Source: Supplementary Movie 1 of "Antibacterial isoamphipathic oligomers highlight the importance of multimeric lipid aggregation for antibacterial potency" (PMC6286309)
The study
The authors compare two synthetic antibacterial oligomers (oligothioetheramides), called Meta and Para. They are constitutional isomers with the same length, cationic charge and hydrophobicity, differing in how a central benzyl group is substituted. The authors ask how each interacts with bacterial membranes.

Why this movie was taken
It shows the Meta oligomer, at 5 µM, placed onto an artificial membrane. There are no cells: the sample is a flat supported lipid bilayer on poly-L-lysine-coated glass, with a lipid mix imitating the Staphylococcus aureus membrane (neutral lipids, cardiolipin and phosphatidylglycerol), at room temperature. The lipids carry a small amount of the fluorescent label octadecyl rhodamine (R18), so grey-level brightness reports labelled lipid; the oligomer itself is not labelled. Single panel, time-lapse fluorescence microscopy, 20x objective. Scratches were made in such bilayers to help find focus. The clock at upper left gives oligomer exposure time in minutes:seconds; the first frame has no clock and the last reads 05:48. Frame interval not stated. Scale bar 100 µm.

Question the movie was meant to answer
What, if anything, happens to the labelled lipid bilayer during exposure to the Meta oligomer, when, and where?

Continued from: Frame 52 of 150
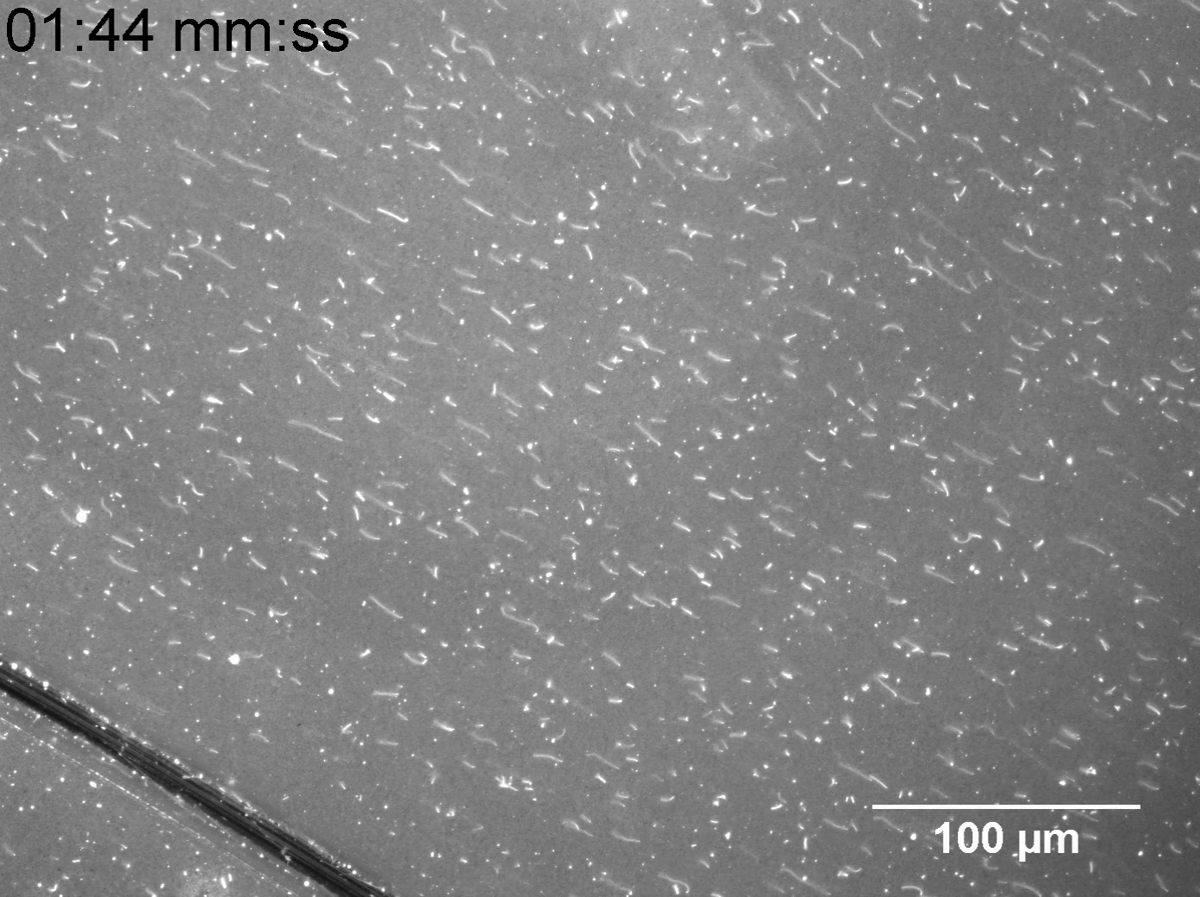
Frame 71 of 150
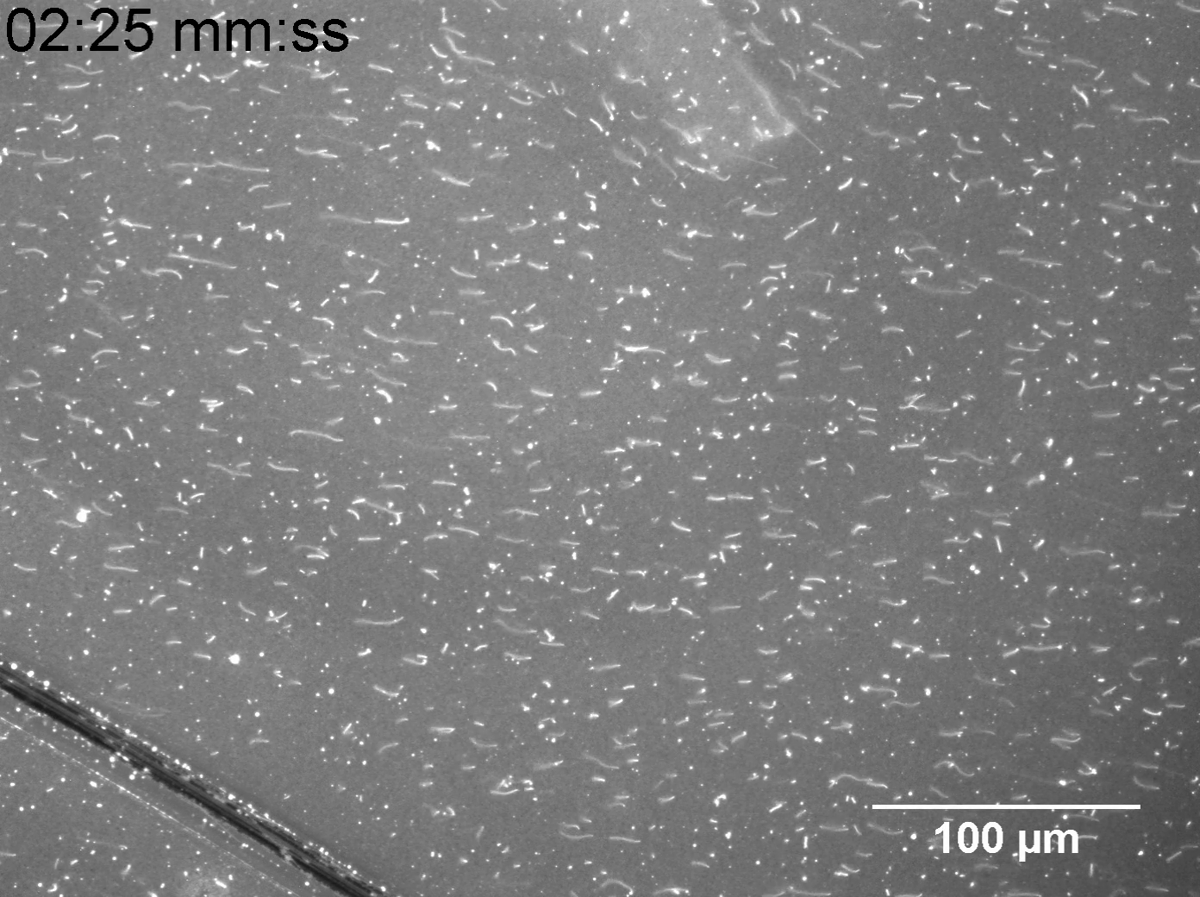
The bilayer keeps exporting area, but now mainly by recruiting new tubules rather than stretching old ones. Tubules that were already long gain less than 10% over these 41 seconds, with the longest still around 20 µm or slightly more, while fresh spots and rods raise the total tubule length by about a third. Lengthening at each site may be approaching a limit, but Meta-driven expansion of the sheet as a whole is not. The tubules also make a shared turn of roughly 20–25 degrees, mostly from about 02:03 to 02:19, while their roots stay fixed; shifting flow again explains this best.

Excess lipid is finding another outlet at the scratch. R18-rich beads become more numerous along it, and the dark band narrows by about 2 µm, from both margins, while its interior striations brighten. The cut edges may therefore be creeping over bare support, although lipid lifted above it could look similar.

The distant patch gains a sharper, angular outline with a bright rim and a thin strand at its corner. This favours a folded or overlying membrane sheet over purely out-of-focus lipid. Elsewhere the bilayer remains continuous.

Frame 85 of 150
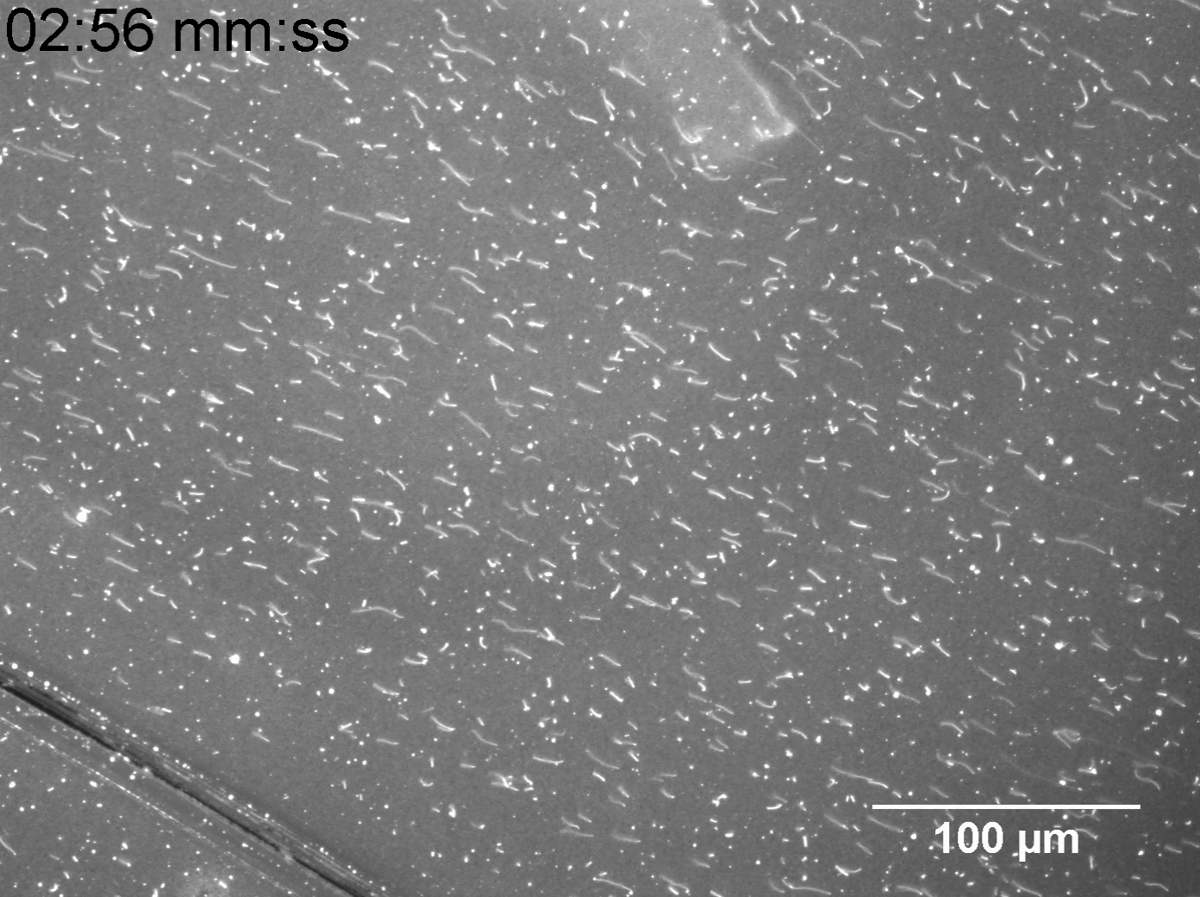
The bilayer is now reclaiming the scratch, while its tubules thicken or brighten more than they lengthen. The dark band narrows to roughly half its 02:25 width by 02:56, more than that along most of it and least at one end. Its striations turn grey until they nearly match the surrounding R18 signal, most clearly on the side facing the open field. This strengthens the idea that the cut edges are spreading over bare support, because lifted or out-of-focus lipid should not fill in strip by strip. Some edge beads also become less conspicuous, so their lipid may be rejoining the sheet. Meta-driven expansion probably supplies the excess area, with the polylysine coating helping to draw the anionic membrane forward; the edges did not spread before exposure.

In the open sheet, total tubule length rises by less than a tenth, yet the R18 signal held in protrusions grows by about a quarter. Spots and tubes are therefore probably gaining lipid without extending, although tubes settling toward the focal plane would look the same. They turn together by about 20 degrees, chiefly from 02:36 to 02:47. The distant patch keeps its angular outline, and no holes appear elsewhere.

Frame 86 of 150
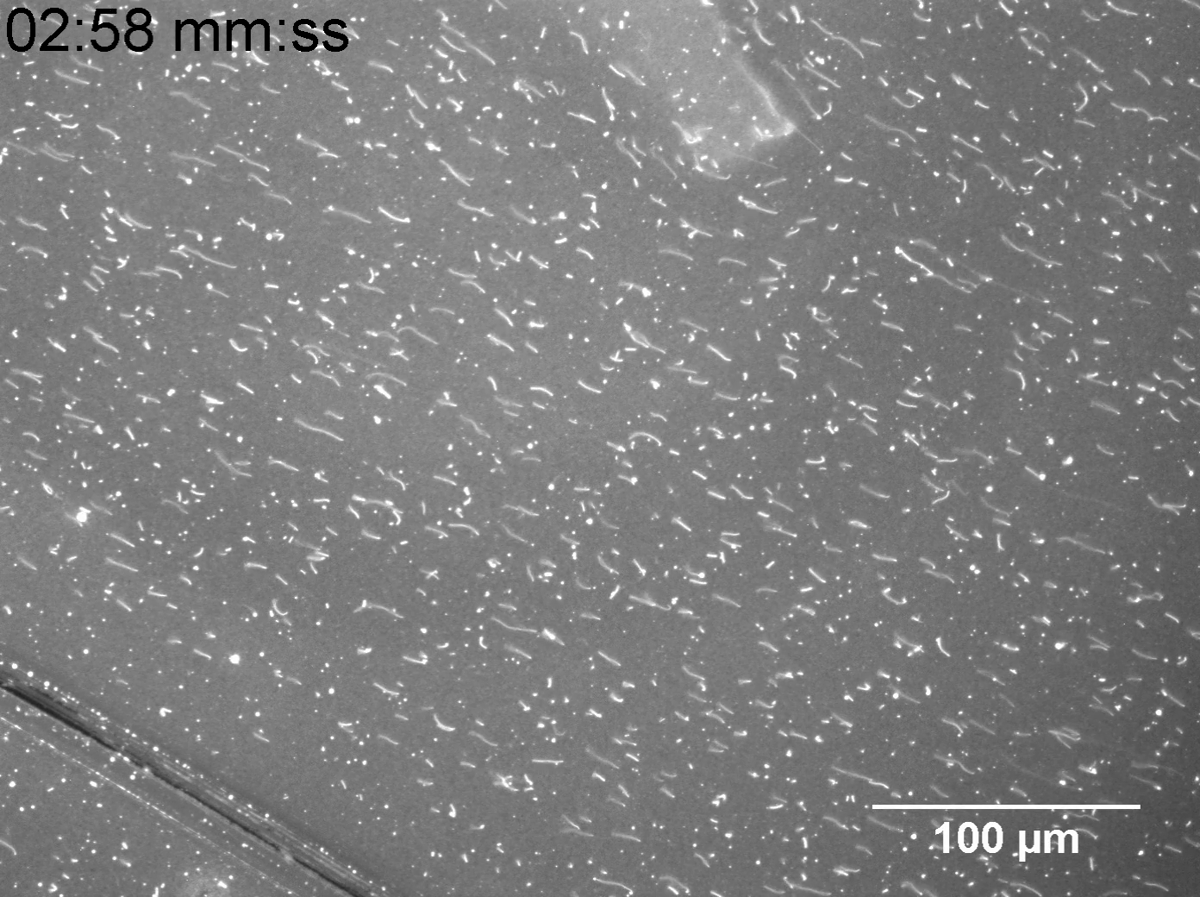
One tubule near the scratch finishes collapsing onto its root. A faint tube about 30 µm long, still extended at 02:54, has drawn in to a blurred mass beside its bright attachment point by 02:56, and is a compact, bright body a few micrometres across by 02:58. That is several micrometres per second, far faster than the tubules grew, so the tube was probably under tension and was let go by flow or by a lost attachment at its far end. Its lipid stays as a bright body beside the root, so it has crumpled or balled up rather than merged fully back into the sheet.

The other tubules simply fluctuate about their attachment points. The longer ones keep their length and shared direction, so the flow that aligns them is probably steady, while short neighbours curl or swing independently, as expected for thermal bending of flexible tubes.

The scratch keeps its narrowed dark core and grey striations, since edge spreading is too slow to resolve in two seconds. The distant patch keeps its outline and the open sheet remains continuous, so there is no sign that Meta has begun gross lipid removal.

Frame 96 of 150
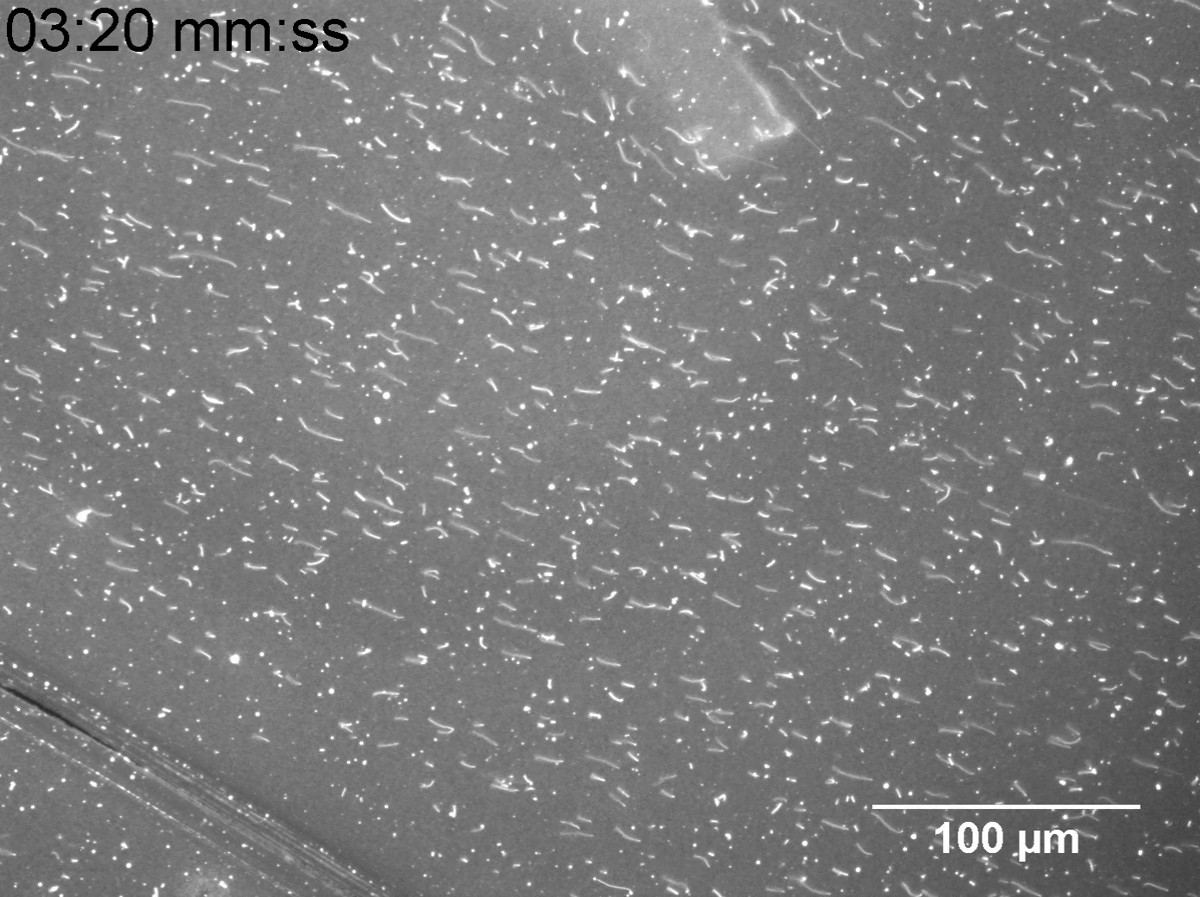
The bilayer has now covered most of the bare support in the scratch. Between about 03:04 and 03:13, the R18-poor core breaks up and fills along much of its length. By 03:20 only a thin dark sliver about 2 µm wide remains at one end. The gap closes at about 0.15–0.2 µm per second in total, so each edge probably advances at just under 0.1 µm per second, plausible for lipid wetting a charged surface. Along the filled part, some streaks are already slightly brighter than the intact sheet. They cannot be residual bare strips, and may be ridged or doubled membrane following grooves in the scratched glass.

The tubules are not visibly paying for this repair: most keep their roots and length while swinging back by roughly 5–10 degrees, probably with the flow. The lipid more likely comes from the adjacent sheet, expanded by Meta, or from edge deposits; the strip just beyond the edge does stay about a tenth dimmer than the open sheet. Without an untreated scratch, the healing cannot be assigned firmly to Meta. The distant patch persists and no holes open elsewhere.

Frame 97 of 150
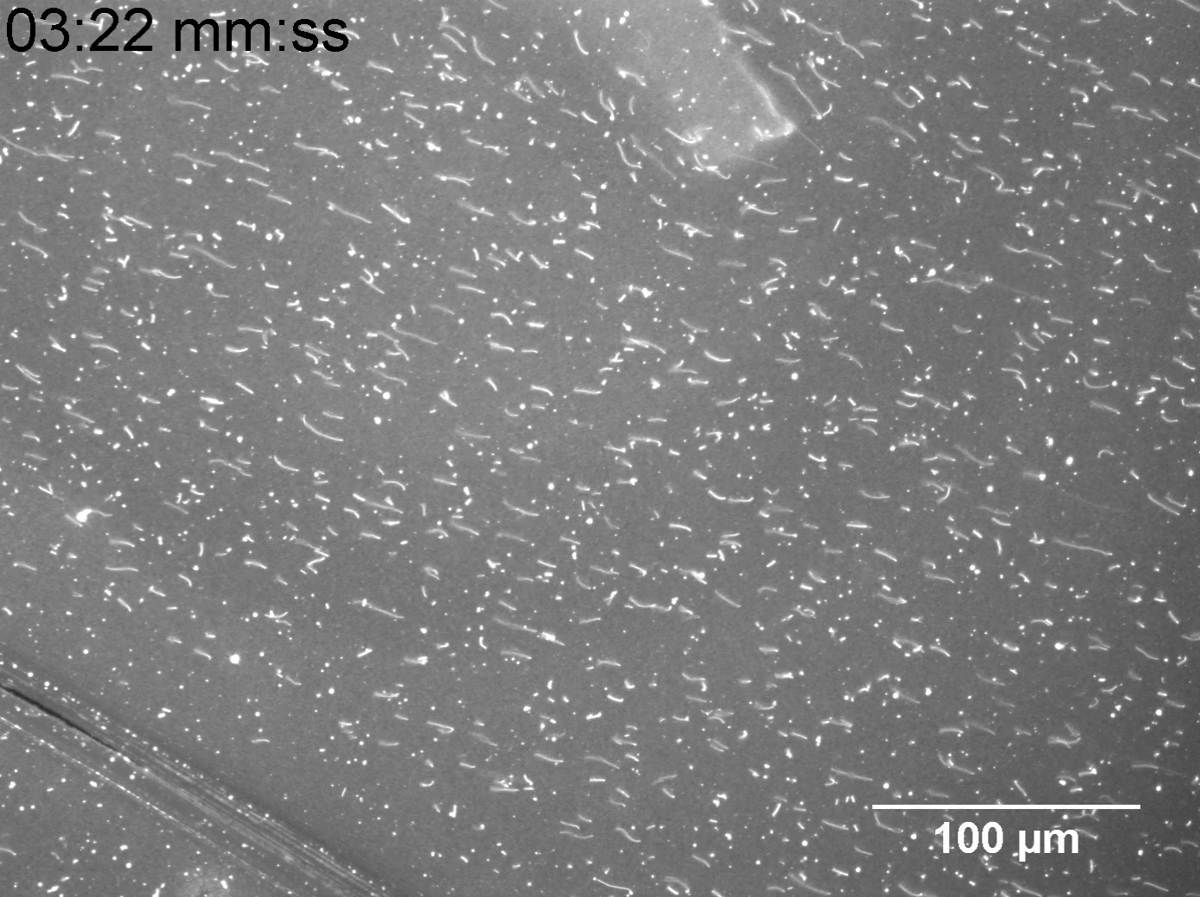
The bilayer makes no net structural change in these two seconds; its tubules keep fluctuating about fixed roots. Most keep their length and shared lean, so the flow that probably aligns them is steady, while individual ones change shape independently. One curved tubule in the open sheet straightens, for example, and neighbours bend or blur differently. That mixture fits thermal bending added to a weak, steady pull, and it shows that the tubes remain fluid enough to flex rather than having set into rigid lipid-oligomer fibres. No tubule clearly detaches or is reabsorbed, so the area already exported appears to be stably held.

The thin R18-poor sliver in the scratch persists. At the edge speed estimated earlier, it would narrow by less than a micrometre here, so this neither supports nor weakens continued healing. The distant patch is unchanged and the sheet shows no new holes, so Meta still produces remodelling without visible gross lipid loss.

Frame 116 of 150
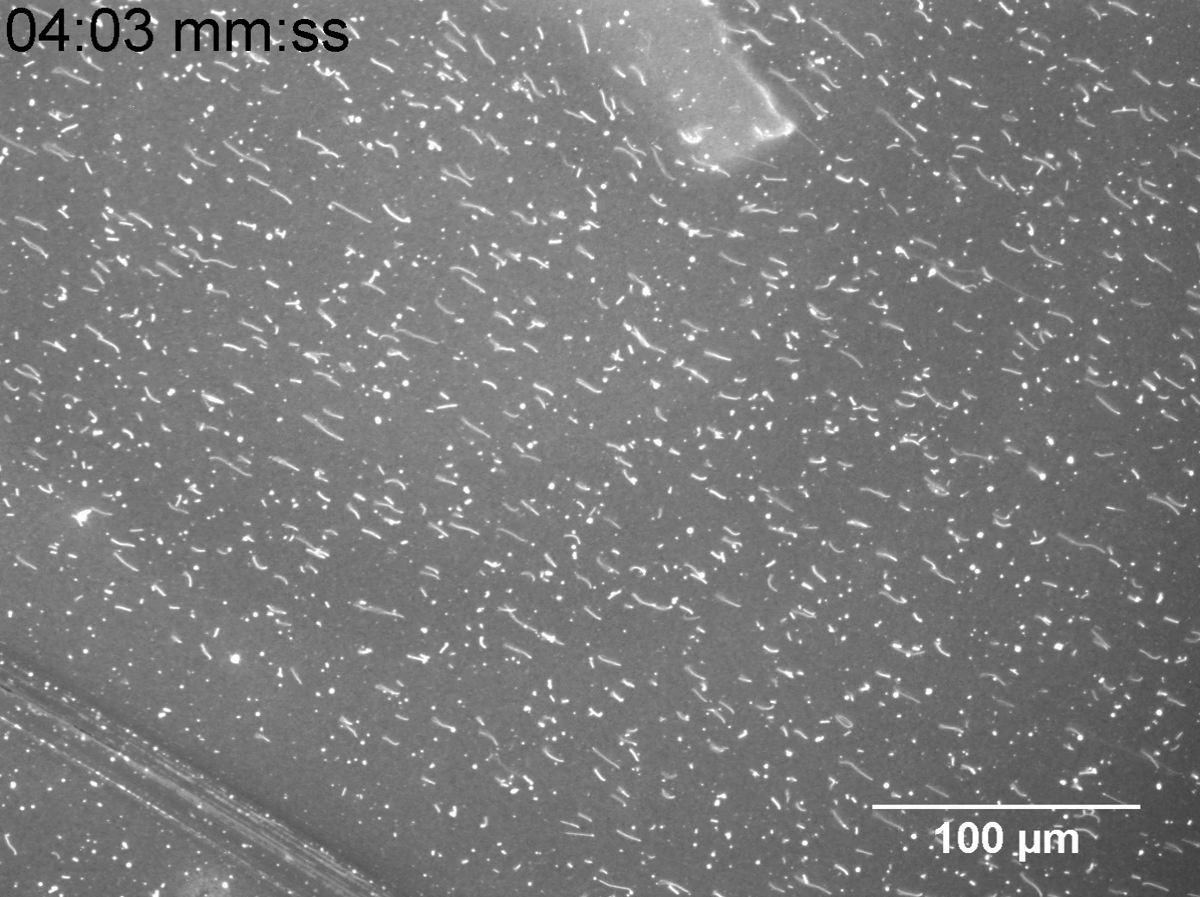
The bilayer finishes resealing the scratch at this resolution. The last R18-poor sliver thins from about 03:22 and is essentially filled by about 03:46. A gap about 2 µm wide takes some 25 seconds to fill, so each edge advances at under 0.05 µm per second, slower than in the preceding half-minute. The excess area driving the sheet may be running down, or this groove may be harder to wet. Nanometre-scale gaps could remain.

The scratch does not simply return to sheet level: streaks and rows of beads along it are now up to about 20% brighter than the open bilayer, while the neighbouring margin stays 10–15% dimmer. Lipid therefore seems to pile up in the groove, perhaps as ridged or doubled membrane, partly at the margin's expense.

In the open sheet, total tubule length barely changes, so the area exported during Meta exposure stays outside the plane. The tubules swing together by roughly 10 degrees until about 03:37, then turn back past their earlier lean by 04:03, still rooted in place. That reversal fits slow, wandering flow and shows they remain compliant. The distant patch persists, and no holes or visible gross lipid loss appear.

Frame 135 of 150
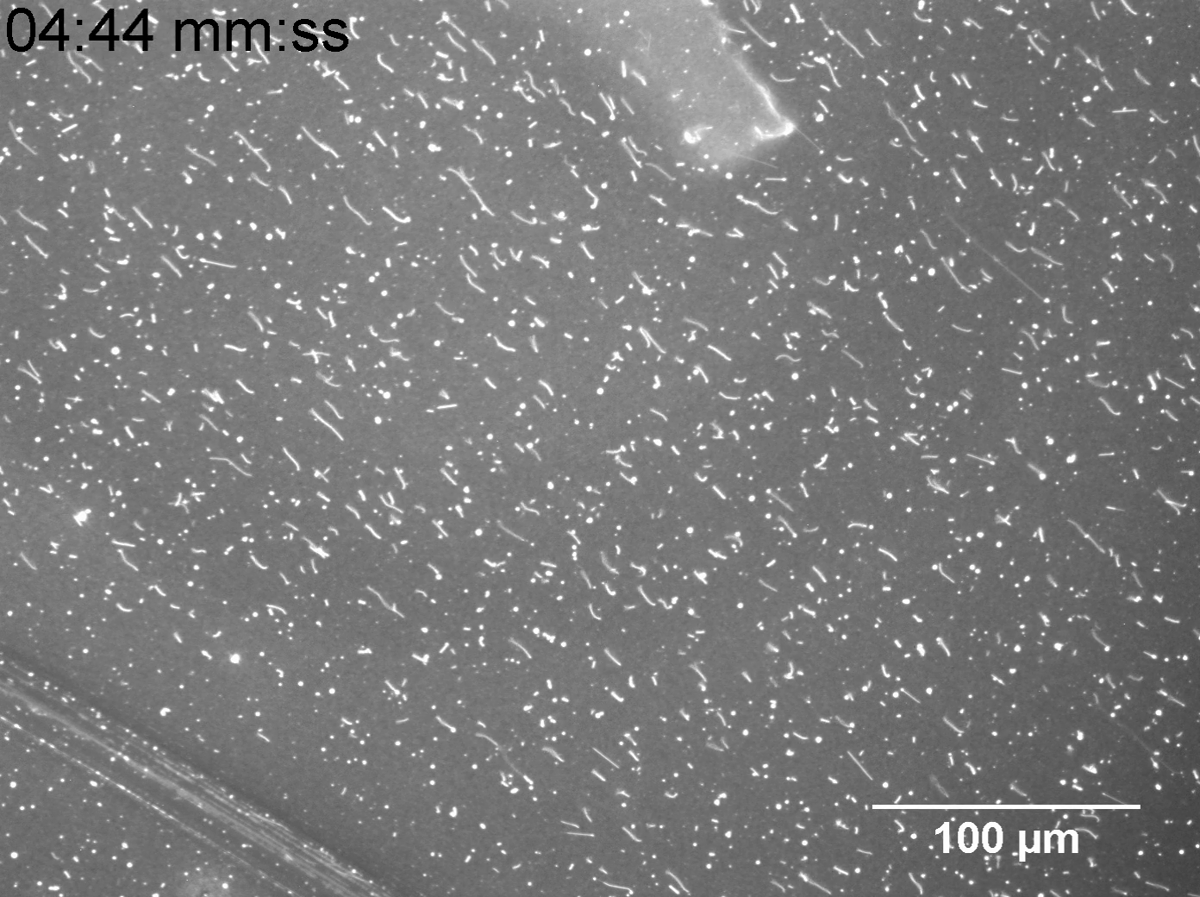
The bilayer's exported lipid stays outside the plane, but some of it now takes a more compact form. Total tubule length falls by about a tenth between 04:03 and 04:44, while the R18 signal held in protrusions does not. Several rods in the open sheet become short hooks or bright spots at the same sites, so lipid is being repacked rather than returned. The tubules also swing gradually by about another 10 degrees around fixed roots, as expected if the current shifts again. Weaker flow may let them coil or tilt upright; partial retraction or rounding into bulbs is also possible, and a single focal plane cannot separate these.

A few tubes remain far more extended: one faint, nearly straight thread on the side of the field away from the scratch spans about 50 µm, so 20 µm describes only the common tubules. It pivots with its neighbours about a bright bead at one end, so it is probably a very thin tube held by one root and stretched by flow.

The scratch remains filled, with streaks brighter than the sheet, and no holes open, so Meta's effect here is still remodelling, without visible gross lipid loss.

